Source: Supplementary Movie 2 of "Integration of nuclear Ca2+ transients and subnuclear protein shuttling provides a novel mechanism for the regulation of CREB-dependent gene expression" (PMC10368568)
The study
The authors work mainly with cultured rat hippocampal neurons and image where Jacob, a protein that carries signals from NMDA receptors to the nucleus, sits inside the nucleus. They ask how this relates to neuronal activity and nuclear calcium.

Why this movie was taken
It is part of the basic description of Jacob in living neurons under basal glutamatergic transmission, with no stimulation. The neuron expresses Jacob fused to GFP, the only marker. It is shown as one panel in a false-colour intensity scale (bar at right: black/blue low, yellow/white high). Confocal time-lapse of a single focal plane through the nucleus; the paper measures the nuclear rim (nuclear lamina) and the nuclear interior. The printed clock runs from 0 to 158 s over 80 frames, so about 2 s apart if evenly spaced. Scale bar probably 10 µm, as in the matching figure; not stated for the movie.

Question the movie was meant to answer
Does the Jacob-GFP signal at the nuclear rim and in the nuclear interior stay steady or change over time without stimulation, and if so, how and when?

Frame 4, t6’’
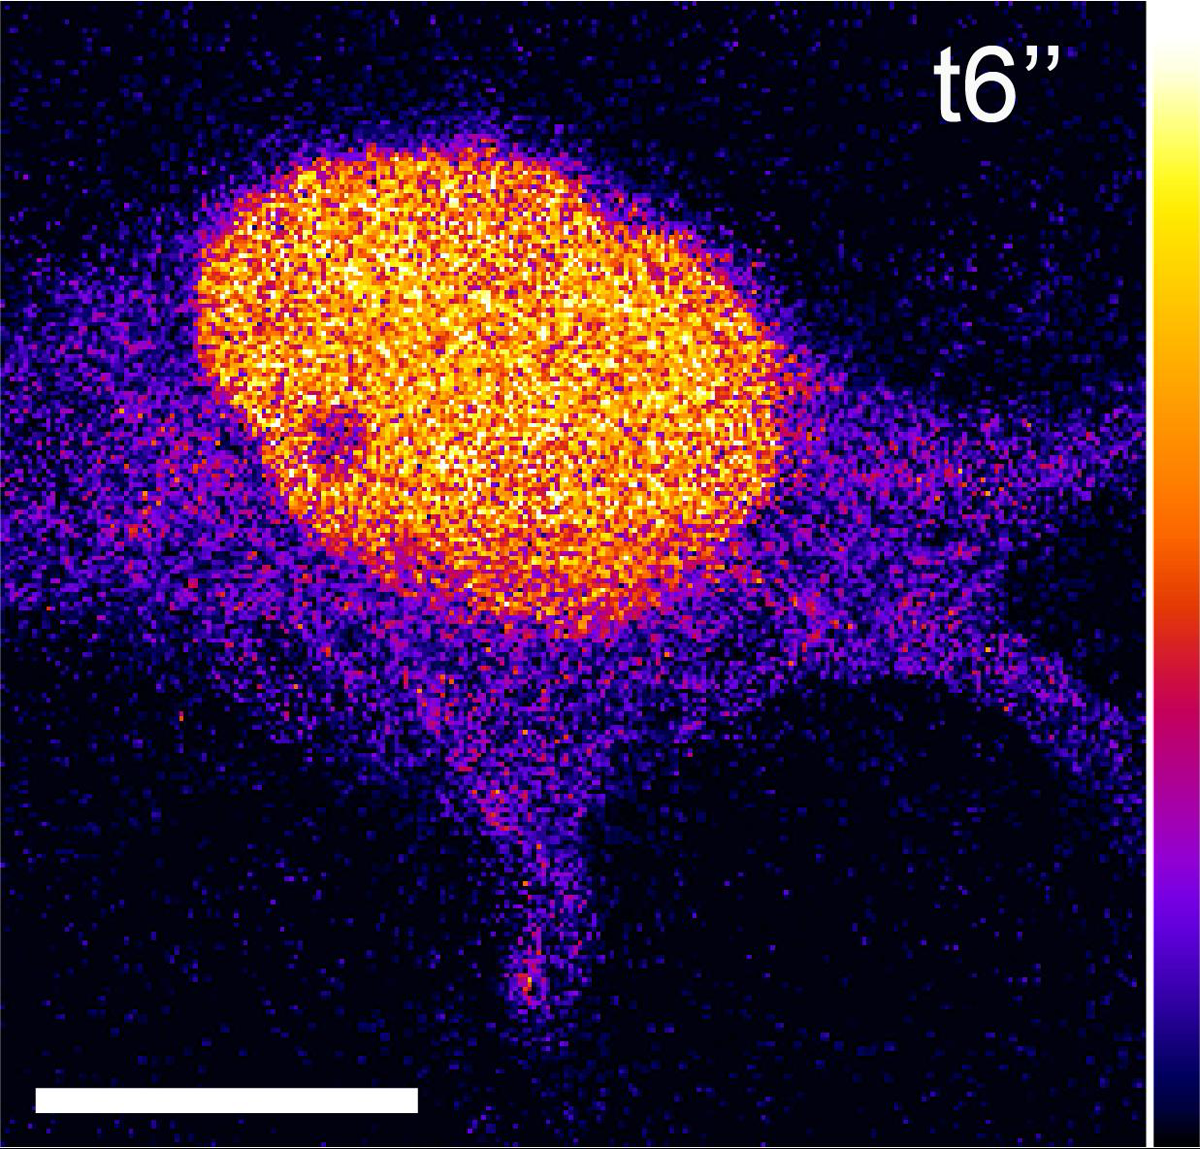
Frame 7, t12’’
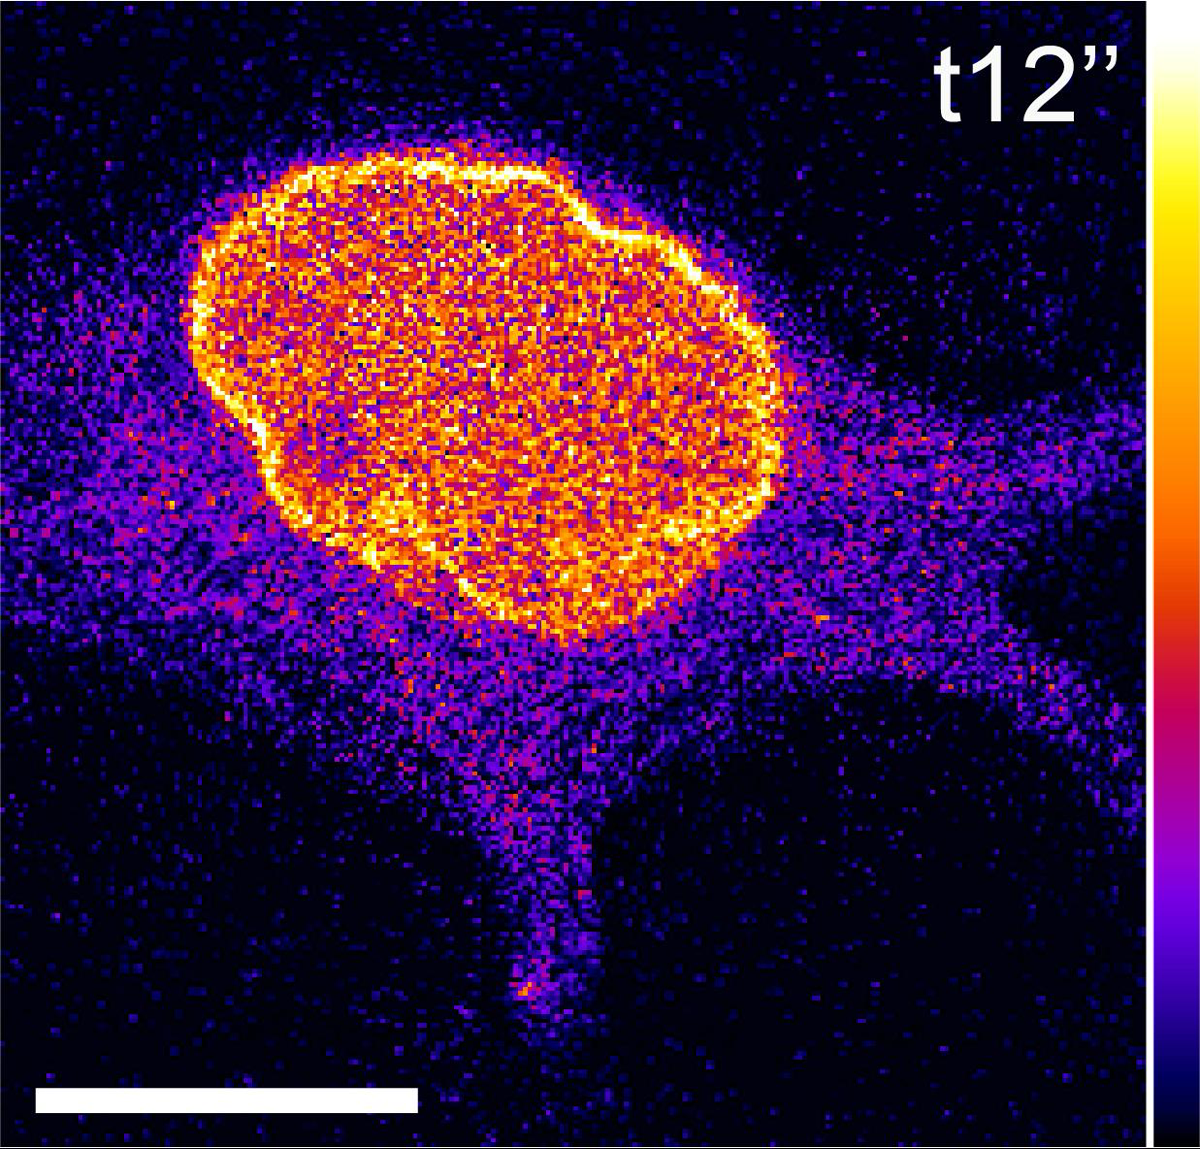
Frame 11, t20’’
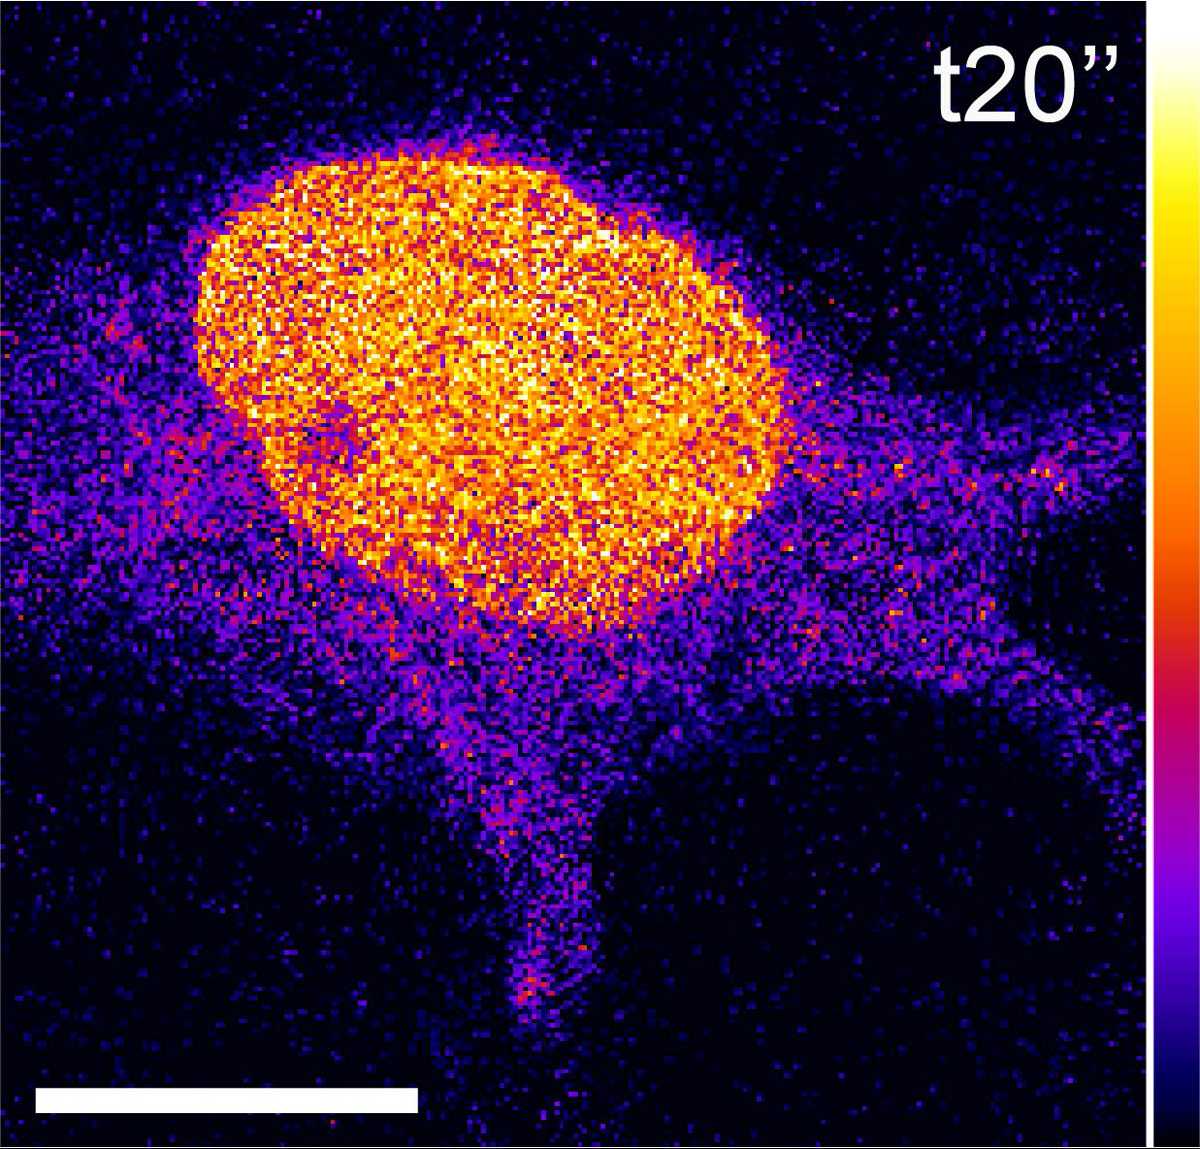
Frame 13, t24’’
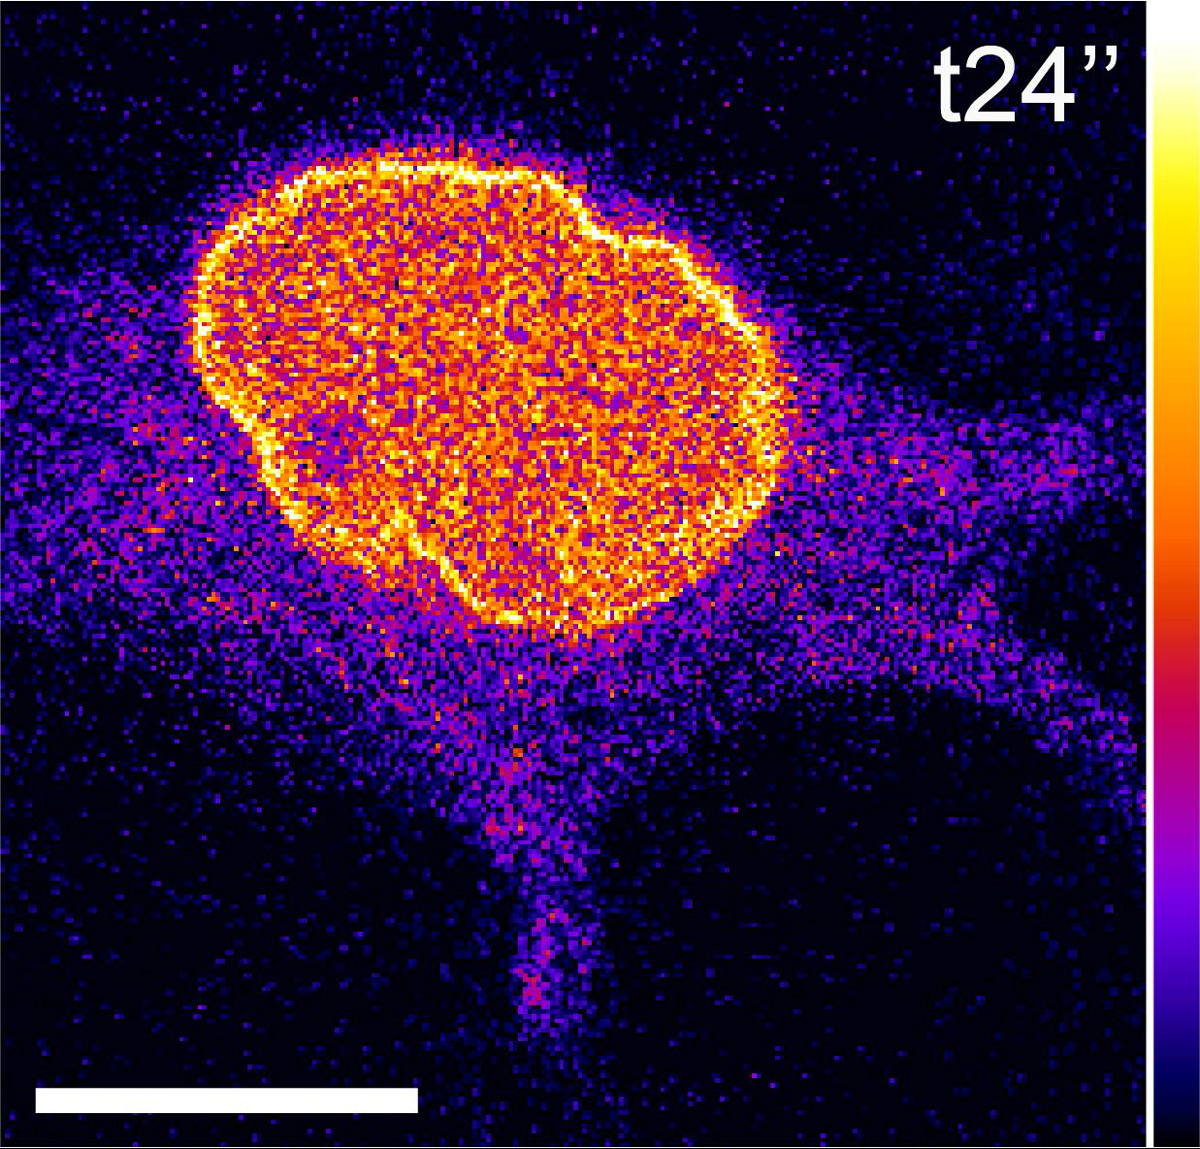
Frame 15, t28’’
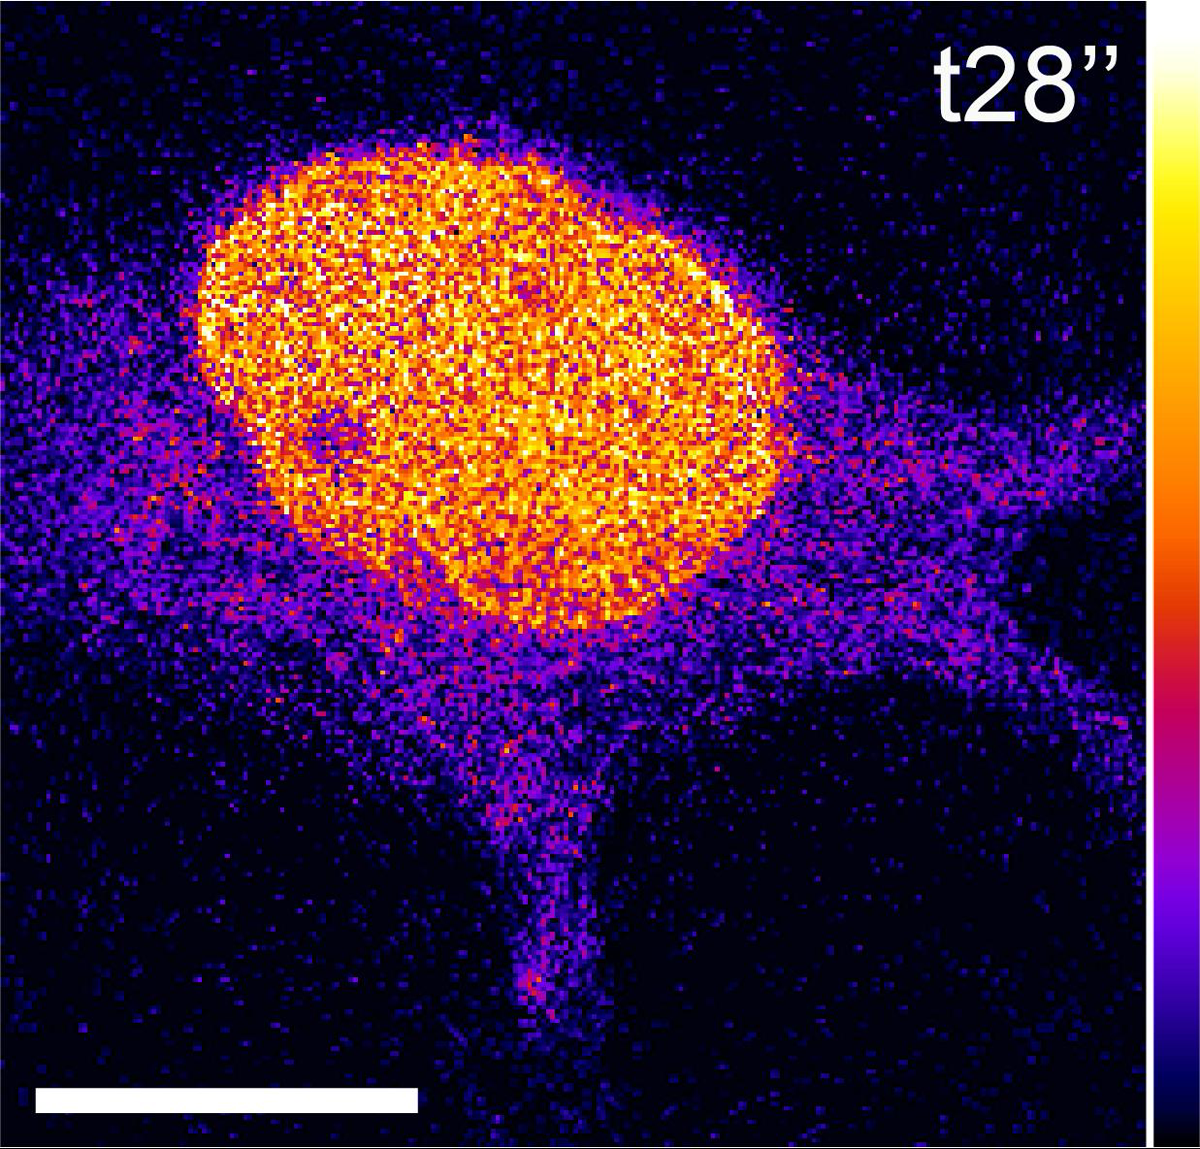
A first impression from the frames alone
Jacob repeatedly leaves the whole lamina within one frame and returns, without stimulation. Frames: the rim is strong at 4, 26, 48 and 130 s, and nearly all of it is lost at 6, 28, 52, 88 and 132 s while the interior brightens. The rim then returns to the same sites. My frame-by-frame notes list eight large events (6, 20, 28, 52, 64, 88, 132, 142 s). The weak somatic signal stays level, so exchange within the nucleus fits better than import or export. Established: Jacob can associate with LaminB1, and somatic calcium rises can reach the nucleus. Inference: a nucleus-wide signal, probably calcium from spontaneous bursts, switches Jacob's affinity for the lamina. Release within about 2 s favours a direct switch, such as a calcium sensor protein, over a slow transcription-coupled or transport step. A very fast modification is not excluded.

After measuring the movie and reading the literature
Nuclear-rim protein Jacob repeatedly lets go and returns
In one unstimulated nerve cell, the messenger protein Jacob left the inner edge of the nucleus within one two-second frame and came back over several seconds, eight times in 158 seconds; the authors already report and plot this in the same cell and link it, in other cells, to calcium pulses in the nucleus.

Jacob carries signals from NMDA receptors to the nucleus and docks on LaminB1 at the nuclear edge. The first reader saw the rim vanish and return without stimulation and inferred calcium. The calcium cause cannot be tested in this movie, which has no calcium or lamin channel. The observation is real, and the source paper already reports it with the same explanation.

In this one cell, 8 of 8 listed events are present, at 6, 20, 28, 52, 64, 88, 132 and 142 s. In one 2 s step the interior gains 19-34% over baseline while the rim falls; this holds with a fixed outline. The upper rim drops to about interior level in 6 of 8 events; 88 s and 142 s keep a visible residue, so 'the whole lamina' needs narrowing. The excess fades with a time constant near 2.6 s.

Focus is unlikely: soma level and texture hold, and the change is reciprocal. The nucleolus is a noisy control and rose at 28 s. In-plane nuclear signal rises 7-9% at every event, which could suggest import; but the soma hardly changes, and a mid-plane slice should brighten when a shell empties inward (inference).

In Movie 3, one stimulation drives Fluo-4 to its ceiling in the frame where rim/interior starts falling, from about 1.96 to 0.85. Return is incomplete, and rim and cytoplasm also dim over time. Dye bleed-through could raise the interior correlation but not lower the rim. Movie 1 shows only two small dips.

The paper cites this movie for this phenomenon, and Fig. 2a and c plot this cell's events. It adds two-colour calcium imaging in nine cells, ionomycin, PLA with endogenous protein, and drugs: 4-AP/bicuculline increases the events, ifenprodil abolishes them, NMDA gives a plateau. Fig. 6 draws the same model. The first reader's joint calcium imaging and receptor block are thus largely done, at 2 s sampling. Tagged lamin, nuclear calcium clamp and faster imaging are not shown.

'Calcium-linked' is well supported across cells; 'calcium sensor switch' is not tested, so I call the interpretation partly supported. The nearest other paper opened imaged every 2 min. One lead remains: release within a frame looks faster than resting FRAP exchange, but in different cells. Real and largely explained, not new.

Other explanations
1. Focus jump or stage movement, about 2%. For: one plane, no lamin control, nucleolus noisy and up at 28 s. Against: rim falls as interior rises in 8 of 8, soma level and texture hold, onset is sharp with exponential return; Movie 3's bright aggregate stays at 251-253 at 2-6 s while the rim falls.
2. Import or export, about 2%. For: in-plane nuclear total rises 7-9%. Against: soma falls by at most 4%, and at two events only (64 and 88 s), on a weak signal. A mid-plane slice of a roundish nucleus under-samples the shell (perimeter/area 2/r, surface/volume 3/r), so release should raise the in-plane total (inference, not tested by z-stack).
3. GFP brightness change from pH or calcium, about 1%. Against: rim falls while interior rises; CyRFP2 fusion behaves alike.
4. Fluo-4 bleed-through, about 1% as a full account of the two-colour result. For: shared excitation, adjacent bands; it could inflate interior r. Against: rim falls while Fluo-4 rises.
5. Lamina or envelope rearrangement, about 2%. Against: rim returns on the same contour. Needs a tagged lamin.
6. Fast activity-linked modification instead of direct calcium binding: a sub-mechanism, not excluded.

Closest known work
PMC10368568 (source; read): same cell, same 8 events, same calcium explanation. Nothing in the first reader's main observation is left as new; only the sub-second timing, lamin control and calcium clamp are missing.
PMC7802242 (Samer 2021; opened, searched passages), nearest other paper: Jacob binds LaminB1, association called transient; z-stacks every 2 min with leptomycin B, no second-scale spontaneous release in the passages seen.
PMC8662305 (review; opened, searched passages): transient LaminB1 binding; no calcium-locked shuttling in the passages seen.
PMC5443517 (opened, searched passages): Oct-1 leaves lamin B1 under stress via JNK; different trigger, no repeated cycles in the passages seen.
PMC1950097 (abstract only): somatic calcium crosses into hippocampal nuclei; no Jacob.
PMC2253627 (abstract only): caldendrin binds Jacob; not shown at the lamina.

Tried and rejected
Rejected as main causes: focus, drift, duplicates, saturation, bleaching; shrinking-outline artefact. Regular oscillator: intervals of 8-44 s give no support. First Movie 3 mask was misplaced, discarded, replaced by a traced rim and central disk. Movie 3 aggregate as focus control: valid early only, it dims to 150-169 at 28-34 s. Movie 1, first as an uncalibrated colour sum, then with its own colour bar: interior rises from about 81 to 91 with rim/interior 2.66 to 2.30 at frames 3-5 before the bleach, and from 56.5 to 62.5 with 2.13 to 1.83 at frames 13-14. These resemble small releases, but hand-placed regions, a region of rim that may overlap the bleach, and one cell make them suggestive only. Searches for the same shuttle in another protein found none; not proof of absence.

